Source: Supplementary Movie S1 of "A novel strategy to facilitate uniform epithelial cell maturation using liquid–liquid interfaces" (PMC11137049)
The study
The authors culture MDCK cells, a dog kidney epithelial line, on the boundary between culture medium and a fluorinated oil (Novec-7500), or on ordinary solid culture surfaces, with or without a fibronectin coating, and ask how cell behaviour relates to maturation of the epithelium.

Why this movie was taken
It compares live cell behaviour on the four surfaces. The images are label-free contrast images (epi-oblique illumination, 4x objective), with no fluorescent marker. Four panels side by side: A, solid–liquid, no fibronectin; B, solid–liquid, fibronectin; C, liquid–liquid, no fibronectin; D, liquid–liquid, fibronectin. For time-lapse, the liquid–liquid interface was a droplet of oil pinned on a fluorinated glass slide under the medium. Cells were seeded at 53,000 per square cm. Images were taken every 15 min for 20 h; the printed clock, counted from seeding, runs from 16 to 36 h. Scale bars 100 µm.

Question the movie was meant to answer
How do cell shape, movement, division and coverage of the surface compare over time between the four surfaces?

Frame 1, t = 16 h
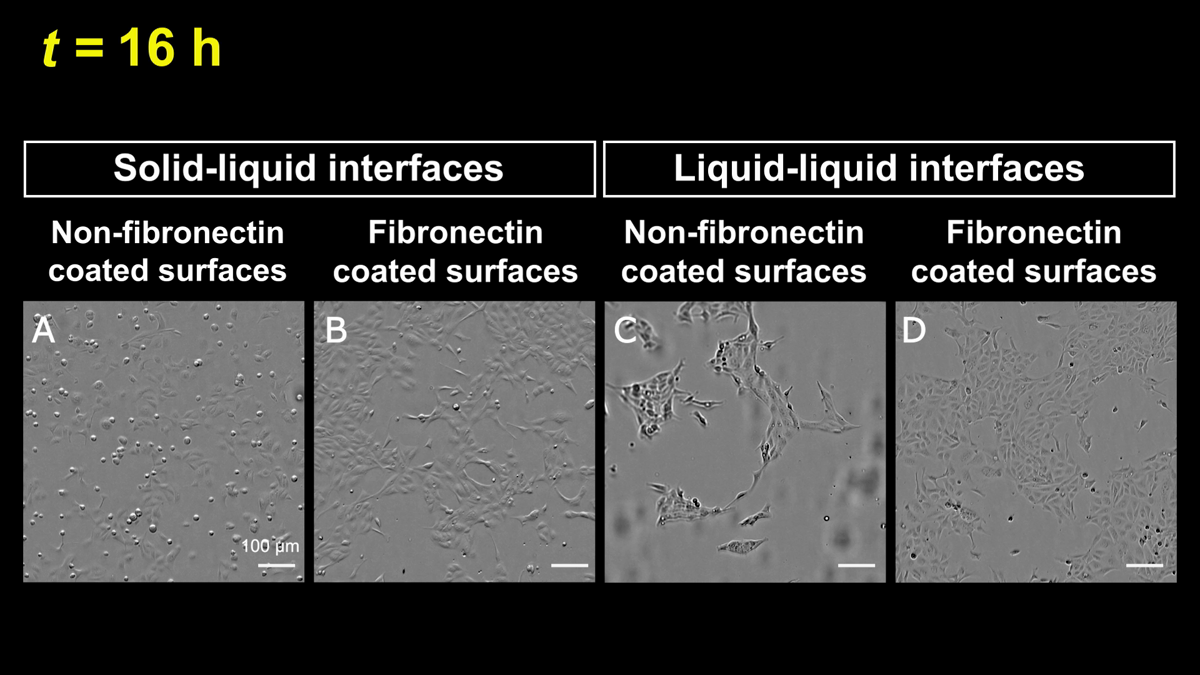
MDCK cells build an epithelial sheet by balancing two kinds of adhesion. Integrins grip matrix such as fibronectin, letting actomyosin spread and move the cell, while E-cadherin junctions join neighbours and carry tension between them. On a solid, the substrate resists that pull. A fluid oil cannot hold a steady sideways load, so on Novec-7500 the resistance must probably come from a protein film adsorbed at the interface. In other work, albumin alone forms a viscoelastic film on this oil, whereas adsorbed fibronectin alone stiffens the interface but stores little elastic stress [PMC9869332], so fibronectin here may act partly as ligand on a film of other proteins. The experiment separates the effect of the ligand from that of the mechanical support beneath it.

By 16 h after equal seeding, the four populations already differ. On uncoated solid, many cells remain round and refractile among thinly spread ones, so attachment is incomplete, though some round cells could be dividing or dying. On fibronectin-coated solid, most cells have spread, as patches linked by spindle-shaped cells. On fibronectin-coated oil, cells form broad patches of closely packed, flatter cells that cover about as much area, roughly three quarters, so a liquid can support spreading when ligand is present. On bare oil, cells cover only about a quarter: compact islands joined by thin cellular bridges, whose concave edges and drawn-out corners suggest contractile tension borne by few anchorage points. None of the four is yet confluent.

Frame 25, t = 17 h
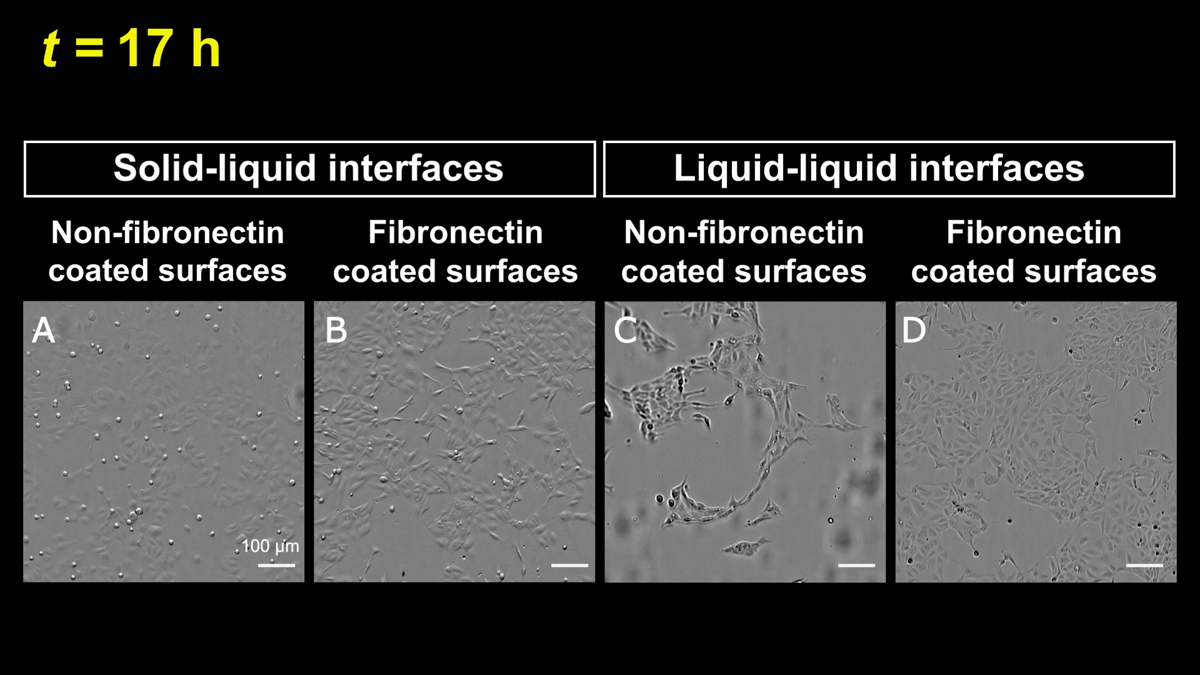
On bare oil, cells are remodelling their connections faster than they spread outward. The island beside the large gap extends an arm that joins the neighbouring island early in the interval. The thin bridge to the lower island parts, then becomes continuous again as that island draws into a crescent. Single cells cross the open interface, and one ends with a long process leading back to the island. This supports the earlier idea of cohesive, contractile cells pulling on few anchors. Contacts probably fail where tension exceeds junction or film strength, and protrusions rebuild them.

On uncoated solid, round cells fall by nearly half. The thinly spread cells among them become more numerous, so many are probably flattening, although some may have detached.

On both fibronectin-coated surfaces, cells are already closing their gaps at a similar pace, with the uncovered area falling by about a fifth on each. On the solid, elongated cells shift past one another and bridge the central gaps, opening one hole while filling others. On the oil, the packed patches push into the open areas beside and below them. Fibronectin therefore supports advance on either support, consistent with integrin traction on an adsorbed ligand.

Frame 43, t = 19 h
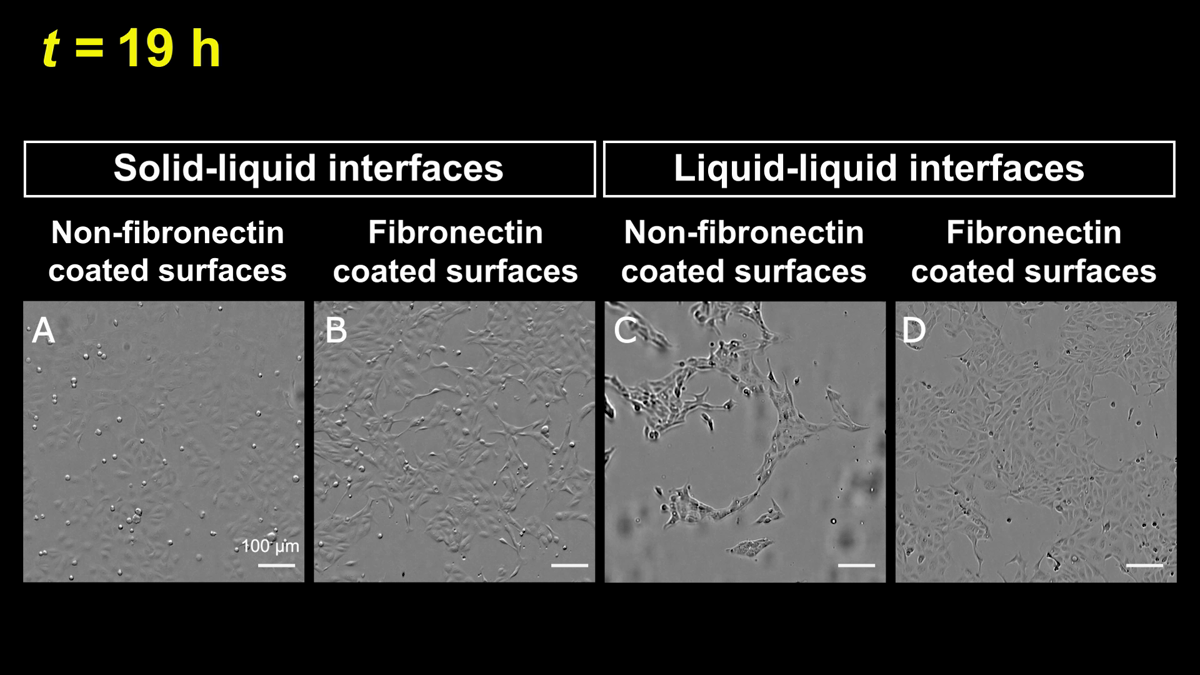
On bare oil, tension is concentrating in fewer, longer cell strands. The central strand's existing thin link to the spindle-shaped group beside it broadens, and its cells draw into a star-shaped node with tapering arms. The lower crescent bunches up at its free end, while the bridge holding it persists. Actomyosin pulling through cell–cell junctions would produce this, with the weakly held interface probably yielding under load. The arm by which the left island joined its neighbour stays continuous, so that contact is durable. A second arm lower on the island nearly reaches across, then withdraws to a short, rounded tip. A lone cell nearby appears as paired round bodies for about half an hour before an elongated form returns; division is possible but unproven.

On fibronectin-coated solid, cells stretch into chains across the remaining gaps, and the uncovered area goes on shrinking, so gripping cells close space even while they move as thin, elongated units. Fibronectin-coated oil keeps broad, cohesive patches, and the opening beside them narrows while others remain. On uncoated solid, many cells remain round, but the flat cells between them spread a little further.

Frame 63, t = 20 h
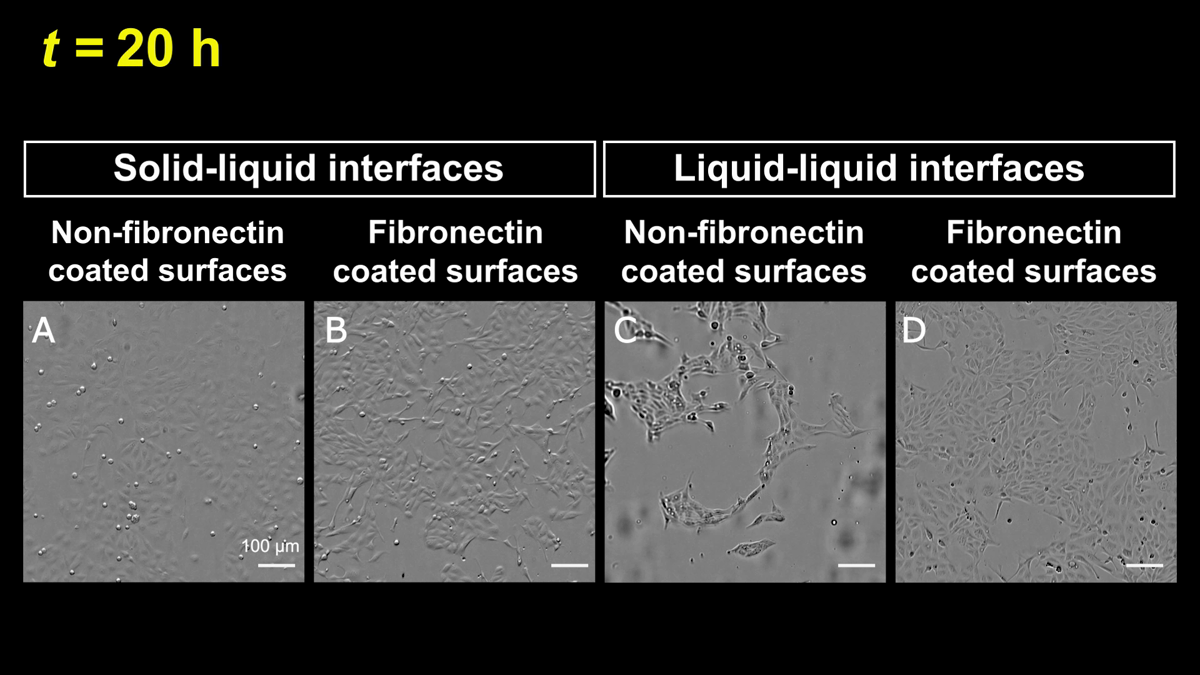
On bare oil, the left island completes a bridge and loses it again. Its lower arm lengthens until it meets the neighbouring group at about 19 h, enclosing a gap, and stays joined for roughly half an hour. It then parts and draws back to a rounded tip, as expected if contraction exceeds the strength of a new contact. The island's upper arm stays joined throughout. The lower crescent compacts into a broader cluster, while its link to the central strand thins to a narrow, drawn-out process. Several rounded cells appear where the central strand meets the upper group; division, lost anchorage or death could each explain them.

On fibronectin-coated solid, elongated cells move into the central gaps, and the long chains seen an hour ago give way to a more even mesh of spindle-shaped cells. Integrin grip on an immobile ligand probably lets cells crawl into free space, and the uncovered area falls by more than a quarter. Fibronectin-coated oil closes a similar share of its gaps, its packed patches advancing on the lower and side openings. On uncoated solid, more round cells disappear, through spreading or detachment.

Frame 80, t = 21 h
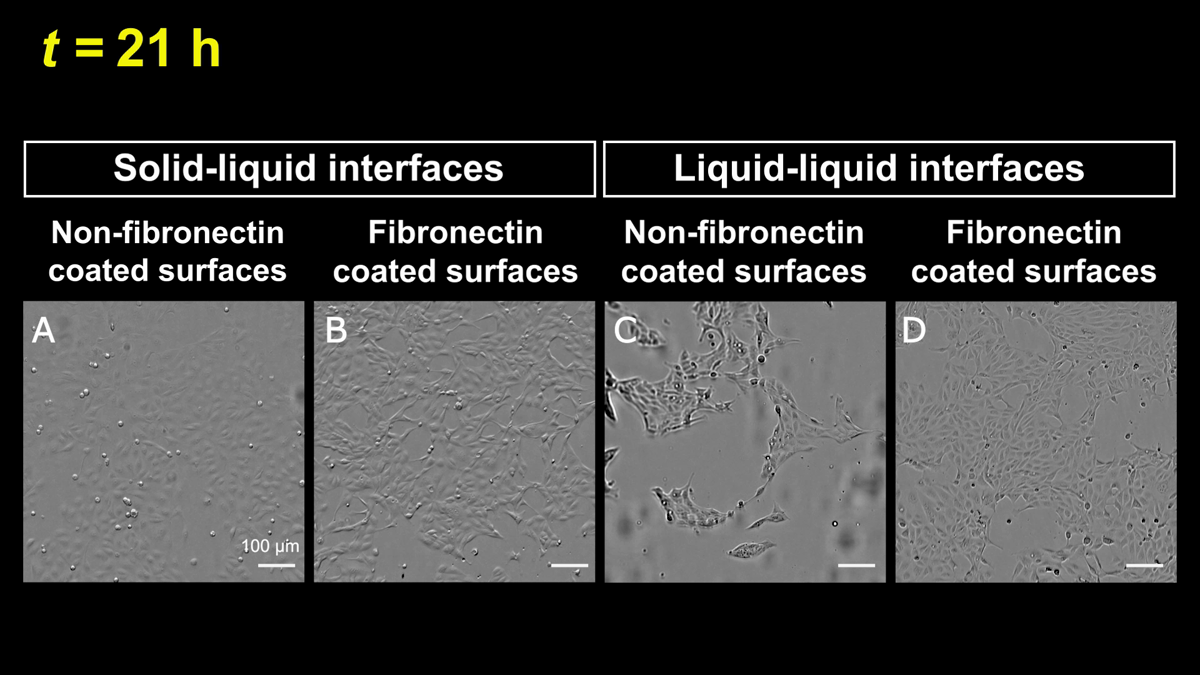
On bare oil, the weakest links in the network are failing while stray cells are recruited into the islands. The process tethering the lower crescent to the central strand narrows until only a rounded cell marks the link. The crescent's end then draws away, leaving a small gap, so its compaction probably overloaded that last contact. The left island's lower arm again throws a fine process to its neighbour, then loses it and shortens, as expected if new contacts break before junctions mature. A single cell below the arm alternates between round and spindle-shaped, then reaches the island and flattens along its edge. This repeated rounding looks more like unstable anchorage than division. The spindle-shaped group beside the central strand merges with it more broadly.

Some rounded cells in the upper group give way to spread, angular ones, which argues against death for all of them.

On fibronectin-coated solid, cells divide: round cells split into touching pairs within about 15 minutes and the halves begin to flatten. The mesh also continues to close, though slowly. On fibronectin-coated oil, the packed patches persist, and cells bordering the lower gap form a smoother, concave edge, probably under shared tension. Uncoated solid changes little.

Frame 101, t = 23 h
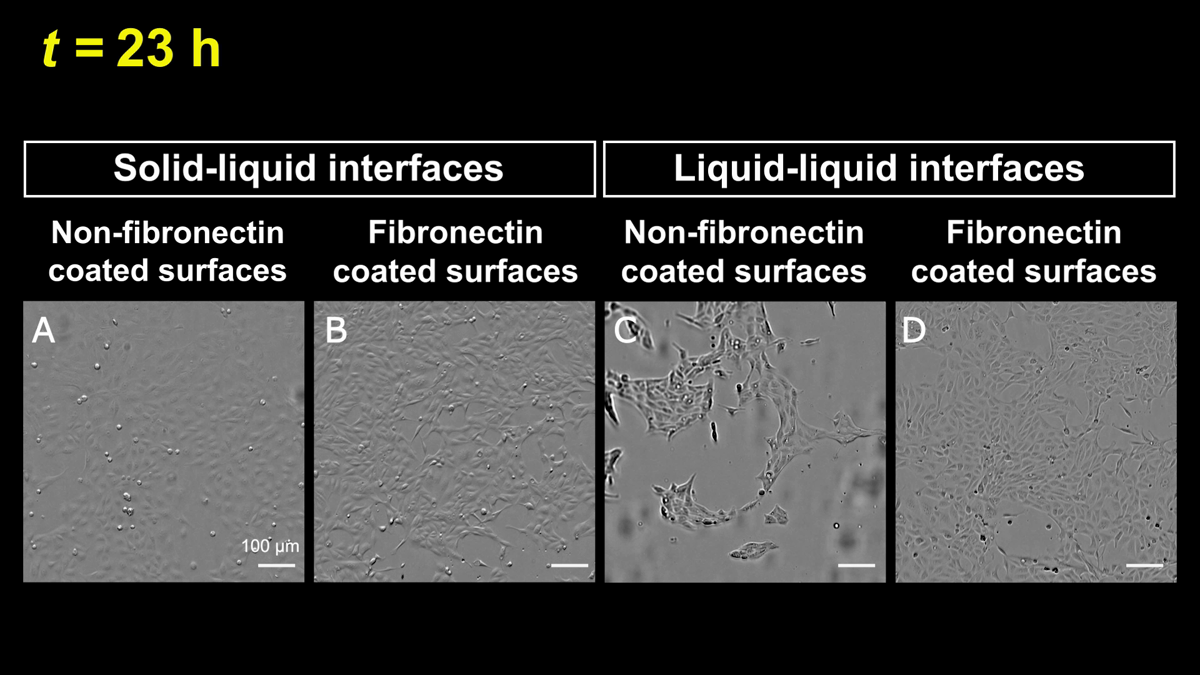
On bare oil, the left island bridges to the central strand and then loses the connection. Its lower arm reaches the strand at about 22 h and holds for up to an hour as a thinning chain of cells. The chain then parts, leaving its end cell on the strand's side, and the island packs along a steeper edge. A spindle-shaped cell separates from another short process and stays beyond the island. Contraction from both ends probably exceeded what the thin chain could bear. The central strand broadens where it joins the upper group. The lower crescent again extends toward the strand, nearly closing the earlier break, so lost links can be rebuilt.

On fibronectin-coated solid, the mesh is filling in: cells move into the central gaps, leaving the clearest openings toward the lower right. Small round cells appear among them around 22 h, and at least one becomes a pair whose halves flatten, so division adds to migration.

On fibronectin-coated oil, neighbouring cells move into the open areas while remaining packed. The lower gap shrinks to a rounder hole, and cells now cross the opening near the right edge. Ligand-supported crawling with junctions intact would explain this.

On uncoated solid, flat cells spread a little further into the gaps.

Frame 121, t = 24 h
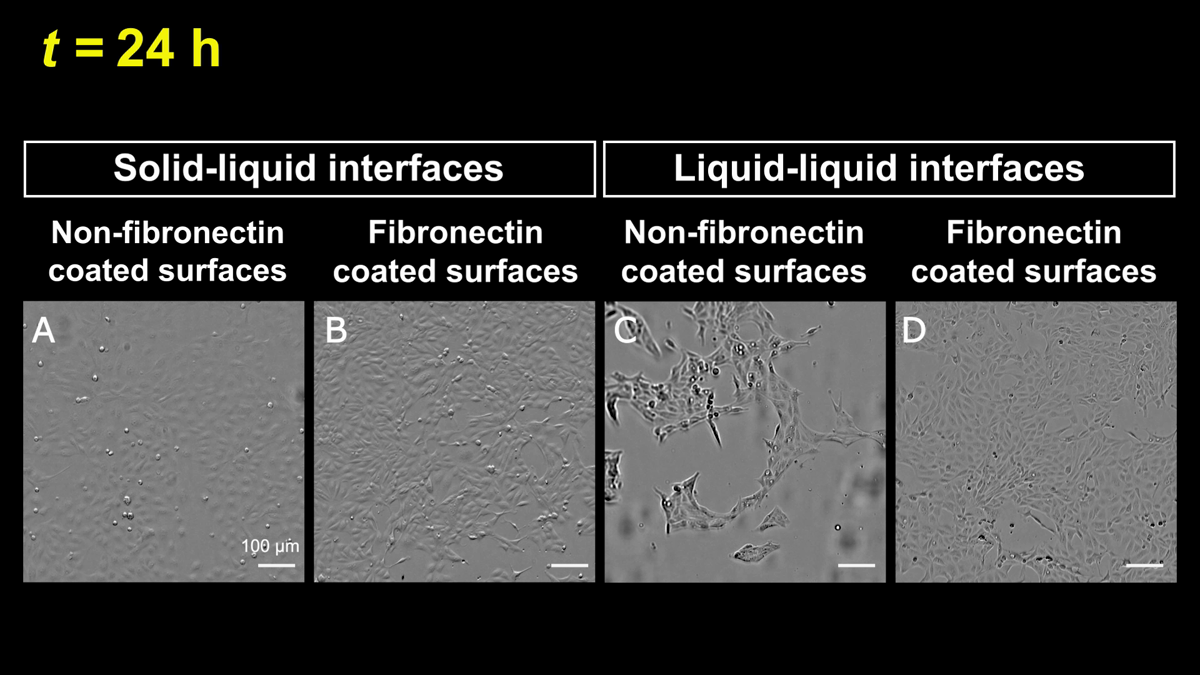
On fibronectin-coated oil, the sheet goes on closing its holes without yet sealing them. The lower gap narrows but stays on the order of 100 µm across, with a few elongated cells along its rim, and the side opening also narrows. Neighbours stay packed, supporting collective spreading on an adsorbed ligand that can bear traction.

On bare oil, cells redistribute along lines of tension instead. The spindle-shaped cell beyond the left island attaches by a fine process, and the island's lower edge then straightens into a cable-like arm reaching past it toward the central strand. Behind that arm the island's edge hollows out, leaving rounded cells in a short chain; contraction has probably pulled weakly anchored cells apart. The lower crescent rejoins the strand while its free end draws into sharp corners with concave sides, so reconnection restores load-bearing more than coverage.

Fibronectin-coated solid grows more even, with remaining openings toward the lower right and a few clustered round cells, possibly dividing. Uncoated solid changes little.

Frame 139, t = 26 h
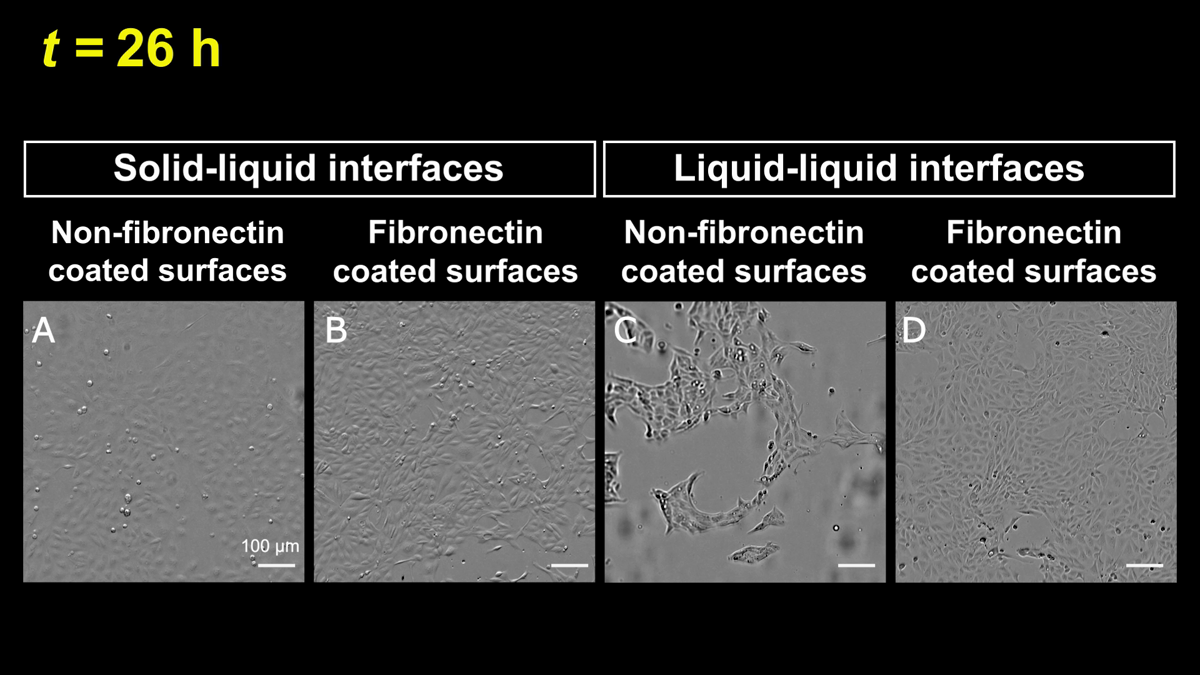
On bare oil, the left island's arm now bridges to the central strand, linking the two cell groups around an enclosed gap. The spindle-shaped cell hanging below the arm shortens, rounds against it and is no longer distinct by 26 h, so it was probably drawn in. Behind the arm, the chain of rounded cells gives way to packed, angular cells. The separation I inferred at 24 h was therefore brief, and many of those cells probably re-anchored.

The new bridge has a cost elsewhere, or at least a coincident failure: the strand leading to the lower crescent thins into a beaded line of rounded cells with small breaks, while the crescent keeps its sharp, concave outline. The 24 h reconnection was not durable, consistent with contraction exceeding weak anchorage, though death of some rounded cells is possible.

On fibronectin-coated oil, cells form a more even, closely packed sheet, with the lower, side and corner openings still unfilled; the lower one is over 100 µm wide. Fibronectin-coated solid is now about equally covered, its main opening toward the lower right. On uncoated solid, the remaining gaps narrow slowly as thin cells spread into them.

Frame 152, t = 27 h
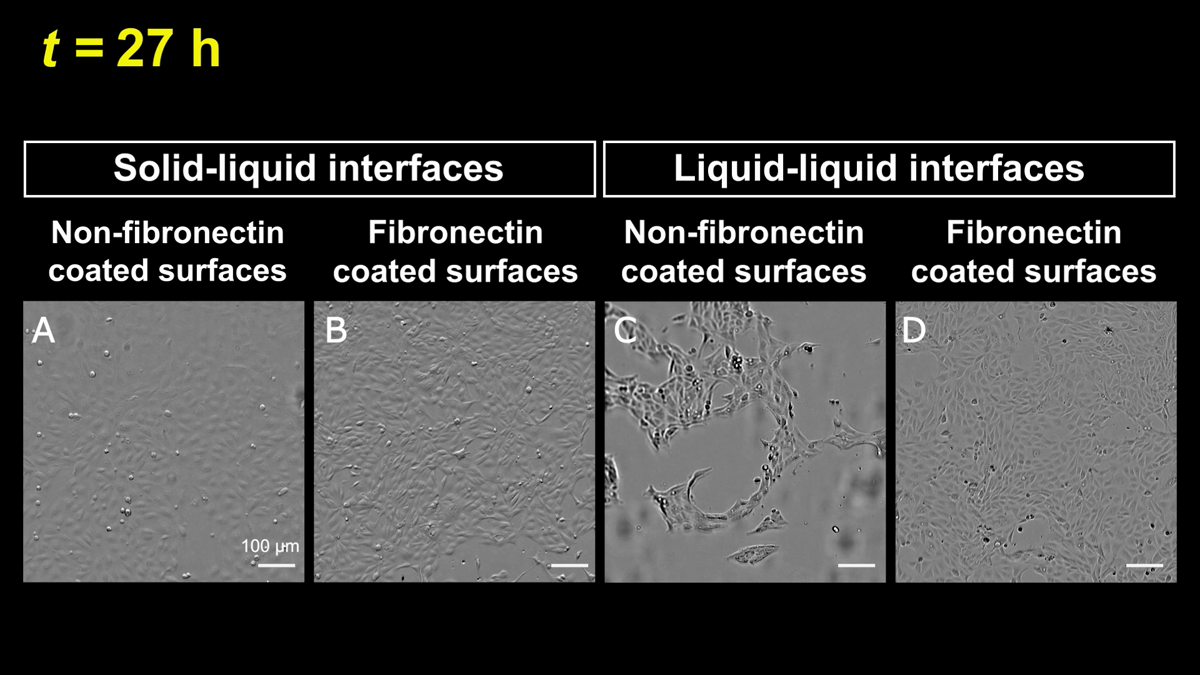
On bare oil, the cells restore a broken tether instead of spreading over the open interface. The beaded line to the lower crescent becomes a continuous strand early in the hour, and the crescent's inner edge then draws into a smoother arc, as expected if reconnected cells share actomyosin tension. Because this happens while the left island's arm still joins the central strand around a smaller gap, it weakens my 26 h suggestion that the bridge cost the crescent its link.

Beside the central strand's upper end, an elongated cell separates and becomes a compact, rounded body. The strand later extends a fine process that reaches it. Lost anchorage followed by recapture fits best, though division or early death is possible. Rounded cells still dot the lower strand, so adhesion there probably remains weak.

On fibronectin-coated oil, cells close more of the lower and right-edge openings while staying packed. Fibronectin-coated solid keeps its lower-right opening, and uncoated solid changes little.

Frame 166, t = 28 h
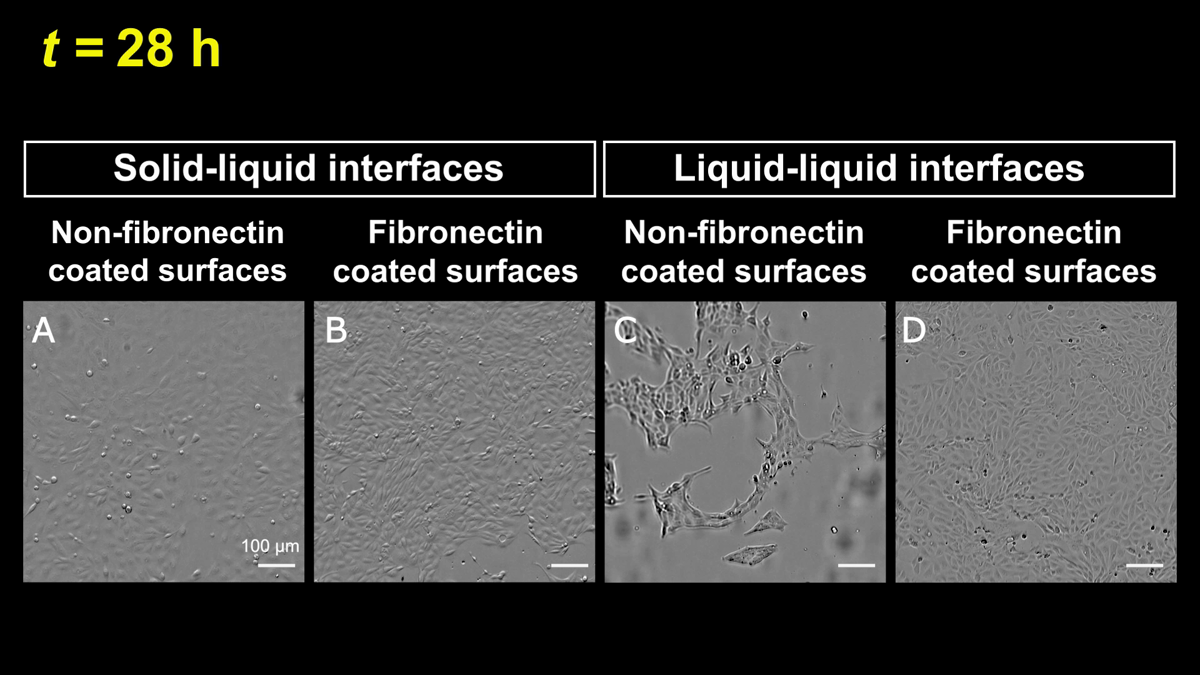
On fibronectin-coated oil, MDCK cells have nearly completed their sheet: the lower opening, still clearly edged at 27 h, shrinks to a remnant about 60 µm across, and a gap persists in one corner of the field. Small dark, round bodies are scattered over the lower part of the sheet. They could be cells rounding for division, or dead or extruded cells on top; several have kept their places for hours, which favours dead cells or debris for those.

On bare oil, the network holds its main connections and completes a recapture. The rounded cell reached at 27 h flattens along the upper group's side arm and becomes part of it. The crescent stays tethered, but its inward-curving horn straightens into a taut edge with pointed ends, consistent with actomyosin tension between few anchors. The outgrowth on the right-hand strand flattens into a triangle with a fine spike, beyond which a small free cell lies, so local spreading is possible without added ligand.

On uncoated solid, a patch of flat cells contracts into plumper, brighter bodies at about 28 h, through mitosis or partial loss of adhesion. Fibronectin-coated solid keeps its lower-right opening, bordered by an arc of elongated cells.

